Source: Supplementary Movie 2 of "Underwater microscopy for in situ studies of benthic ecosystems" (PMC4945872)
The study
The authors build a diver-deployed underwater microscope with a long working distance objective, an electrically tunable lens for fast focusing and a ring of focused LEDs. They use it to film living seafloor organisms, mainly reef corals, without touching them.

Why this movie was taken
It is one of the overnight time series made to see what coral polyps do under natural conditions. A living colony of the coral Stylophora was filmed in place on the reef in the Gulf of Eilat, at 4 to 8 m depth, with the instrument left to image on its own. No treatment is described. It is a single reflected-light colour view with no stain or marker named; most of the authors' imaging used white LEDs. 3x objective, nominal field 2.65 x 2.22 mm, 1 image per second over about six hours at night, played at 24x. Scale bar 1 mm. The clock (upper right) gives minutes since recording began; it runs from 150 to 334 min in the usable frames and may jump, since the file holds too few frames for continuous coverage.

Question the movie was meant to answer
What do neighbouring polyps do over the night when left undisturbed, and does their behaviour change with time?

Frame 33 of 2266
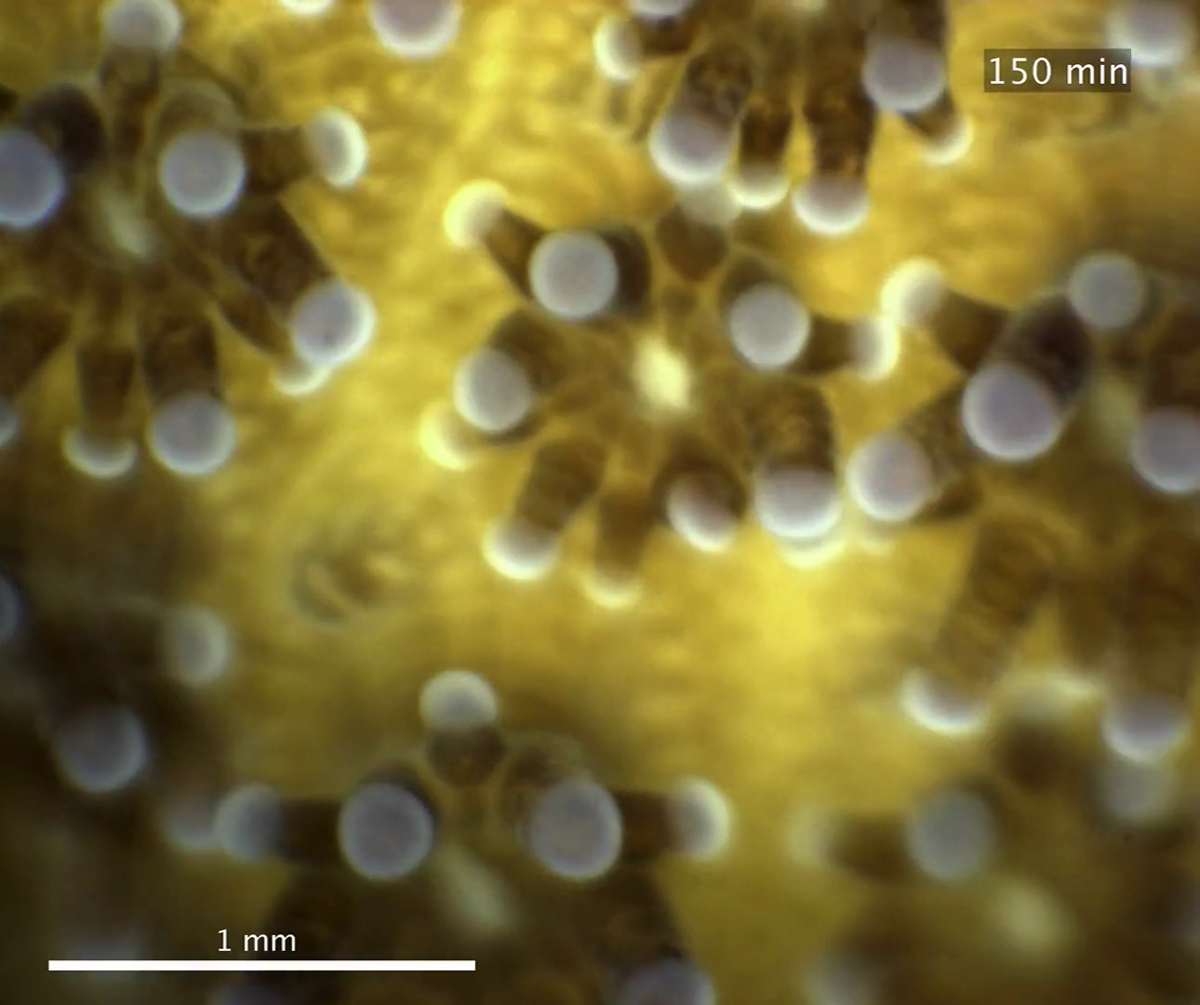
Each flower-like unit is one *Stylophora* polyp, a soft cylinder of two cell layers with a ring of tentacles around a single mouth. The polyps are joined by a continuous living sheet, the coenosarc, seen as the paler tissue between them, which overlies the skeleton and in corals generally lets neighbours share nutrients and signals. The brown of the tentacle stalks most likely comes from symbiotic algae in the gastrodermis. The round, whitish tips are acrospheres, in corals typically packed with stinging cells and apparently poor in algae here.

A polyp stays extended by holding seawater in its gut cavity, against which muscles work as a hydrostatic skeleton. Contracting those muscles and expelling water folds it away. Many corals expand at night to catch plankton, so the question is whether these polyps hold one posture, cycle or interact.

At 150 min the colony is broadly expanded. The central polyp holds its tentacles out in staggered fashion, some raised toward the lens and others splayed over the coenosarc, around a pale central spot that marks its mouth region. Tips of adjacent polyps nearly meet or overlap, although one view cannot prove contact. No prey is evident, so this is probably a feeding-ready posture rather than active feeding.

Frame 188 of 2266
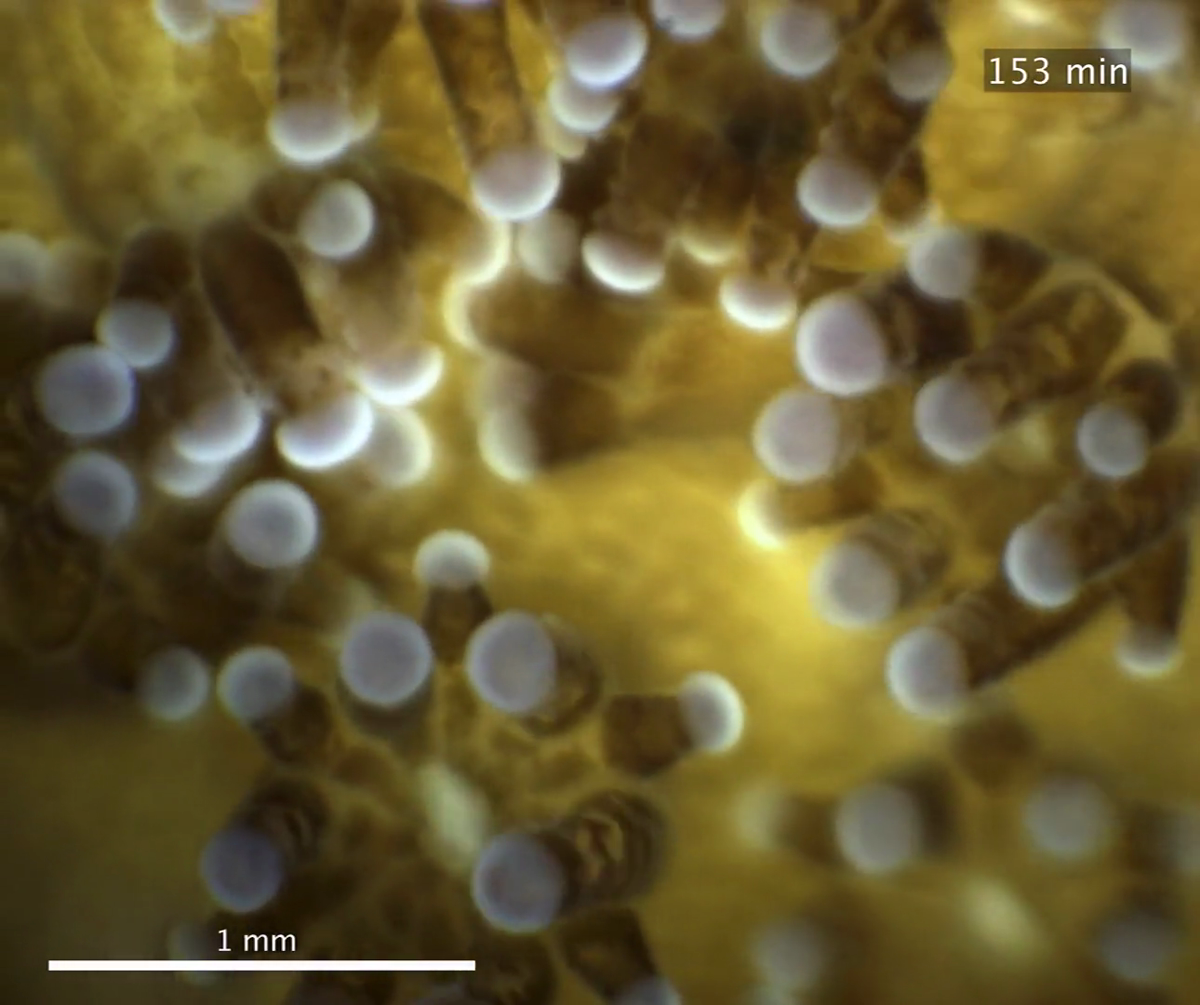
The central polyp has left its symmetrical, feeding-ready posture and bent over toward its upper-left neighbour, while that neighbour has tilted down to meet it. The start is abrupt: late in minute 151 most of the swing happens within about 3 s, and the lower, left-edge and right-hand polyps lurch toward the group in the same moment. By 152 min the central mouth is out of view, the stretched column lies exposed, and the acrospheres press into or overlap the other polyp's bunched tentacles. Mouth-to-mouth contact cannot be seen.

Both polyps probably contract longitudinal muscle on one side of a water-filled column, which bends it without deflating it. Part of the lurch is shared, so a pulse of surge may have set it off, but the polyps move inward from different sides and then hold the bend, which a single push would not explain. The lower polyp stays open around its mouth, so this is not a colony-wide withdrawal.

A small dark, glossy body, probably a tiny crustacean, moves past the upper polyp's tentacle tips before 153 min without visible capture. Prey is therefore within reach, and a response to food is as plausible as social contact between clonemates.

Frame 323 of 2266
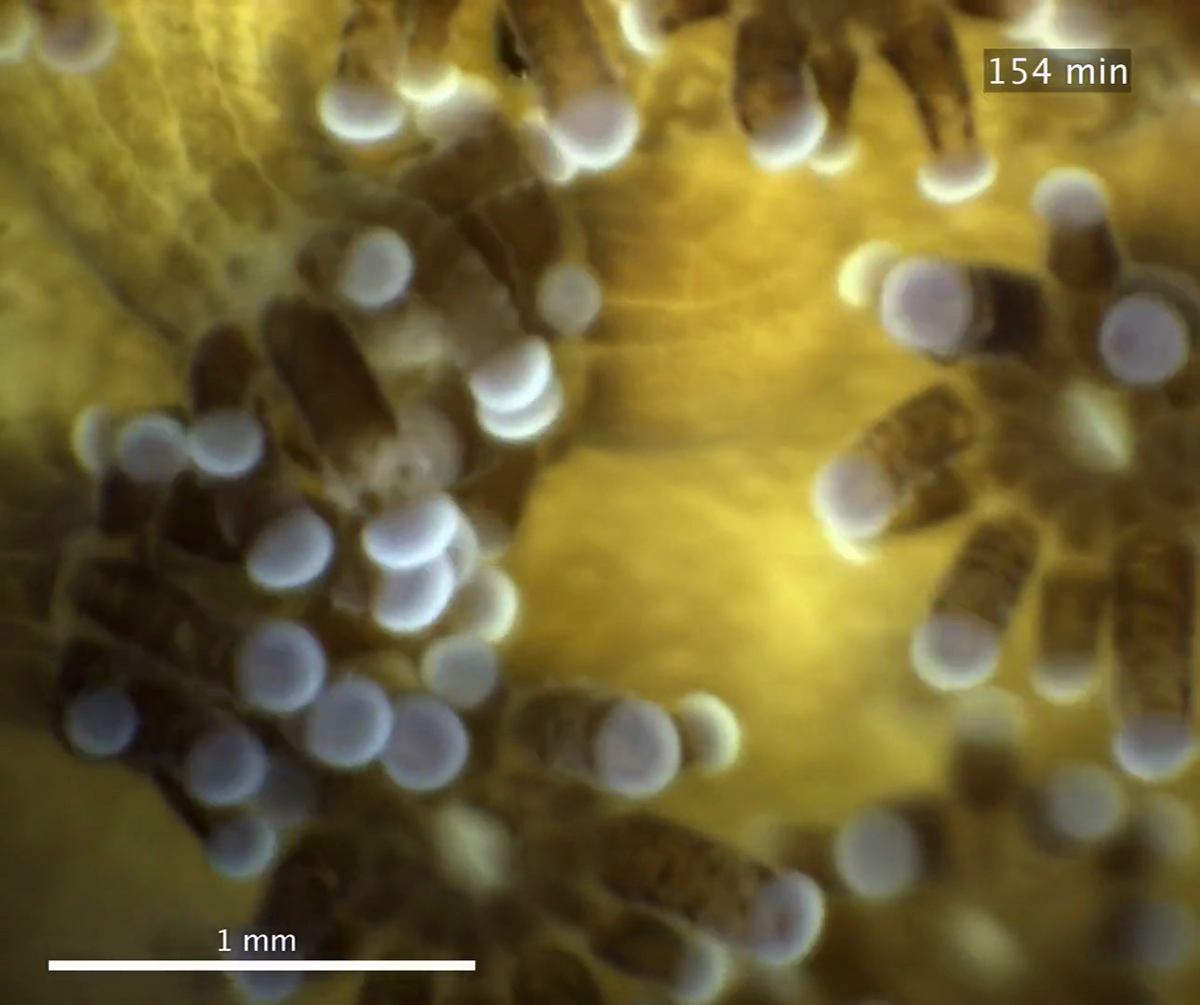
The cluster is changing members: the central polyp and its upper-left neighbour stay bowed together, while others join or leave. The right-hand polyp first leans in until its acrospheres overlap the central polyp's column, then stands up between 153 and 154 min, its mouth facing the lens and tentacles spread. The upper polyp also draws its tentacles away. Neither closes, so each probably relaxed its one-sided contraction and kept its gut inflated.

The lower polyp reaches into the cluster, draws back into an open rosette, then tilts again. Meanwhile a polyp at the left edge swings long tentacles toward it, crowding their tips together, though contact remains unproven. Such staggered, opposite movements suggest local control by each polyp's own nerve net; one current or colony-wide signal would tend to move them together. The central polyp's stretched column shows fine lengthwise lines, probably where mesenteries, the internal partitions carrying retractor muscles, attach.

A dark, glossy, seed-shaped body about 0.14 mm long, probably a small crustacean, appears beside the central column at 154 min and travels about 0.4 mm in 6 s. A similar one lies among tentacles of the upper polyp some 20 s later. No tentacle visibly holds it, but potential prey is moving through the cluster, so shared feeding gains weight beside exchange between clonemates.

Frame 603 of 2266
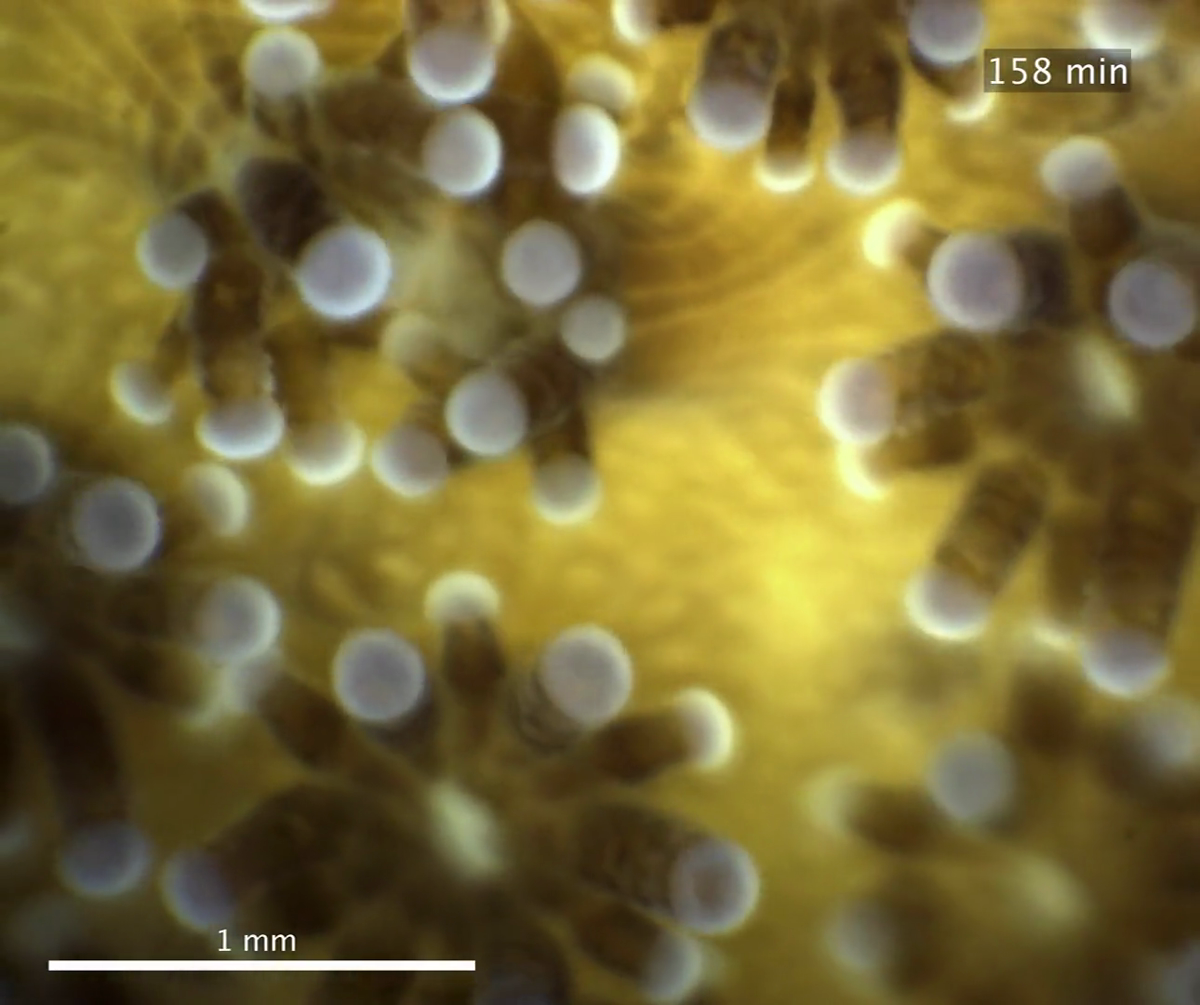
The outer members leave the cluster one by one and resume the feeding-ready posture, while the central polyp and its upper-left neighbour stay joined. The left-edge polyp and the lower polyp go first: by about 155 min the left-edge polyp has swung its tentacles back toward its own mouth, and the lower polyp stands as an open rosette, which it then largely holds. Because each rights itself while still expanded, it probably relaxes its one-sided contraction and lets gut pressure straighten the column.

The core pair stays bunched, and between 156 and 158 min its tentacles fan out into one ring around a broad pale area. About a dozen tips ring it, close to one polyp's usual complement of twelve, but they come in from both sides and the central polyp's line-marked column is still stretched. The ring is therefore probably shared, with two oral discs turned toward each other around pale mouth tissue.

The right-hand polyp leans briefly away and recovers, again on its own schedule. The outer polyps part without obvious damage or lasting withdrawal, which argues against a fight, but no visible food or mucus transfer reveals the purpose.

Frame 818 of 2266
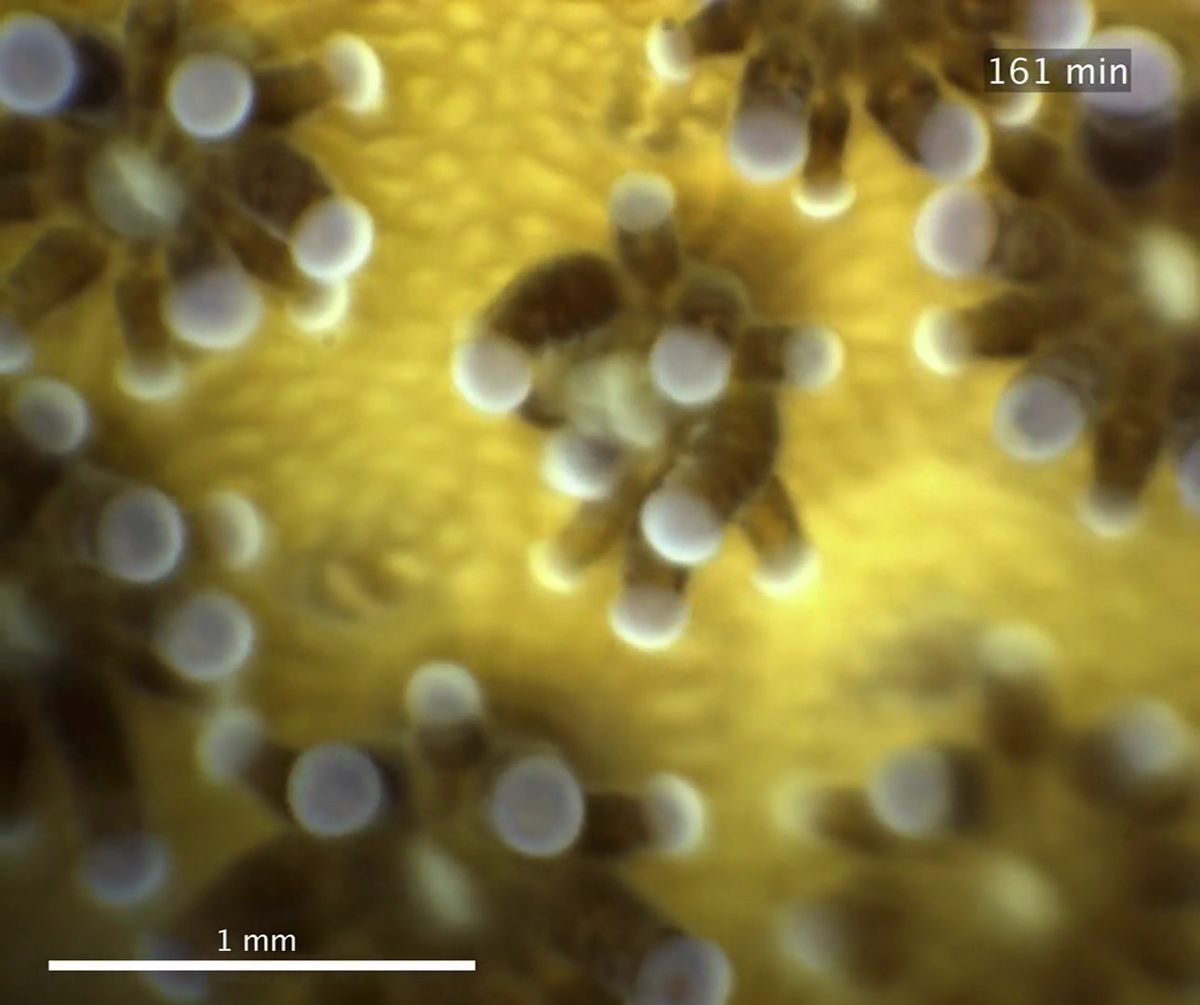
The last bowed pair now separates, the central polyp and its upper-left neighbour. Their oral discs part first, within about 3 s late in minute 158, baring the knobbly coenosarc between them. Both mouth regions are then broad and pale; the neighbour's bulges with pale, streaky folds, as if its lips or upper pharynx were everted. That makes mouth-level contact during the bout likely. A few tentacles still reach across, their acrospheres overlapping or touching until about 160 min. One of the central polyp's tips looks drawn out to a cone at 159 min, so mucus or discharged stinging threads may have held it, though neither is resolved.

By 161 min the neighbour is an open rosette and its bulging mouth has shrunk to a slit. The central polyp stays partly tilted and curls that tentacle back toward its still broad, pale mouth region. Everted mouths and a tentacle brought inward resemble feeding or food sharing, but no food can be made out between them. The lower polyp tilts away and folds two tentacles over its mouth, then reopens within a minute or so, while the right-hand polyp shifts outward. Individual timing persists, and expansion continues.

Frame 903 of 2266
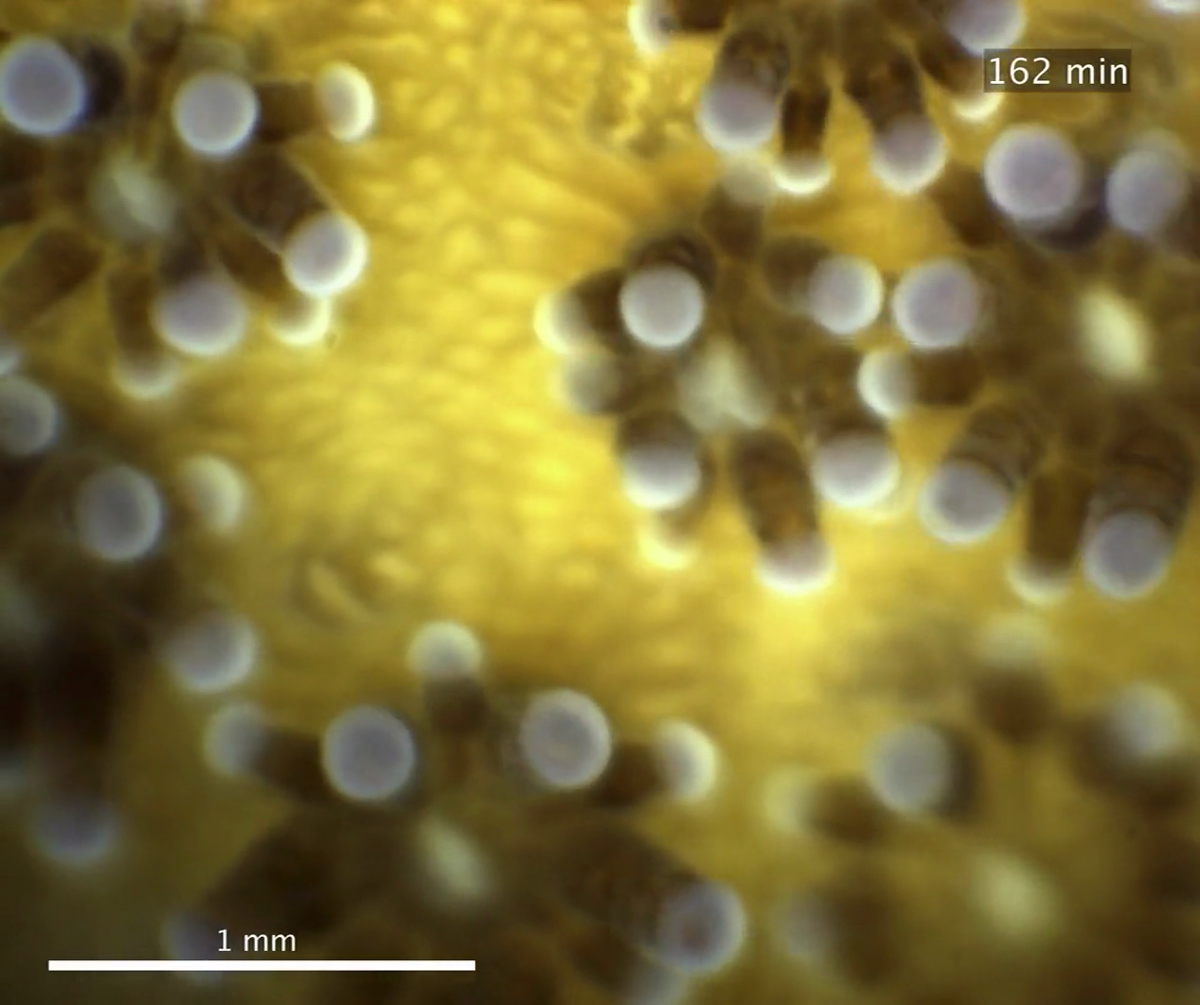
The central polyp now changes partners, leaving the upper-left neighbour, which stays open, and making a new link with the right-hand polyp. Late in minute 161 a tentacle tip from each polyp meets or overlaps, and within about 3 s the central polyp rocks from its tilted posture toward that side. The reaching tip then looks drawn out, as if stuck to its partner by mucus or discharged adhesive threads, though neither is resolved.

The lower and left-edge polyps lurch in the same instant, so a pulse of surge probably helped, and touch cannot be singled out as the trigger. The later steps are less easily passive: in minute 162 the right-hand polyp tilts inward too, bringing more acrospheres together, while the upper-left polyp stays upright. Another central tip overlaps one of the upper polyp's.

The central polyp uncurls the tentacle held near its mouth, and no food is visible, so the feeding reading is not strengthened, though its mouth region stays broad and pale. Repeated, partner-switching contact now seems more likely than a single chance entanglement.

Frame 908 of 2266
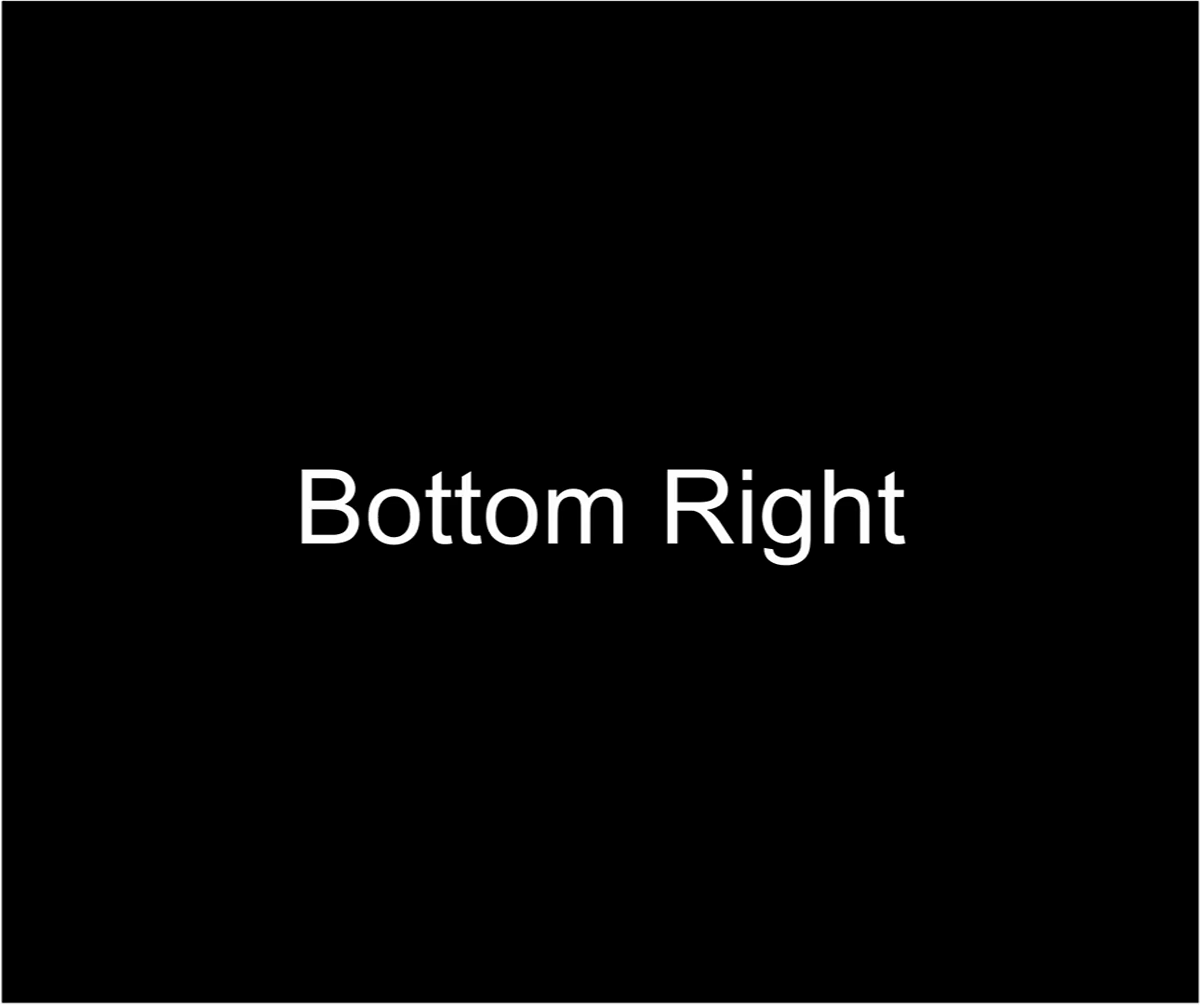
The colony cannot be read here: a title card, "Bottom Right", replaces the living view, so the darkness says nothing about polyp withdrawal. The central and right-hand polyps were still inclined toward each other, with tentacle tips meeting or overlapping, when last seen at 162 min. How long that link lasted, and whether the two straightened on their own as earlier pairs did, is therefore unknown.

The card probably directs attention to polyps in that corner of the field. Just before the cut, the polyp there was expanded, its tentacles spread around a pale mouth region, and the lower polyp beside it was also open. Neither had joined the central pair, so they give a useful baseline for whether bending and contact also occur elsewhere in the colony. Because the clock may jump, any new posture after the card should not be read as a sudden response.

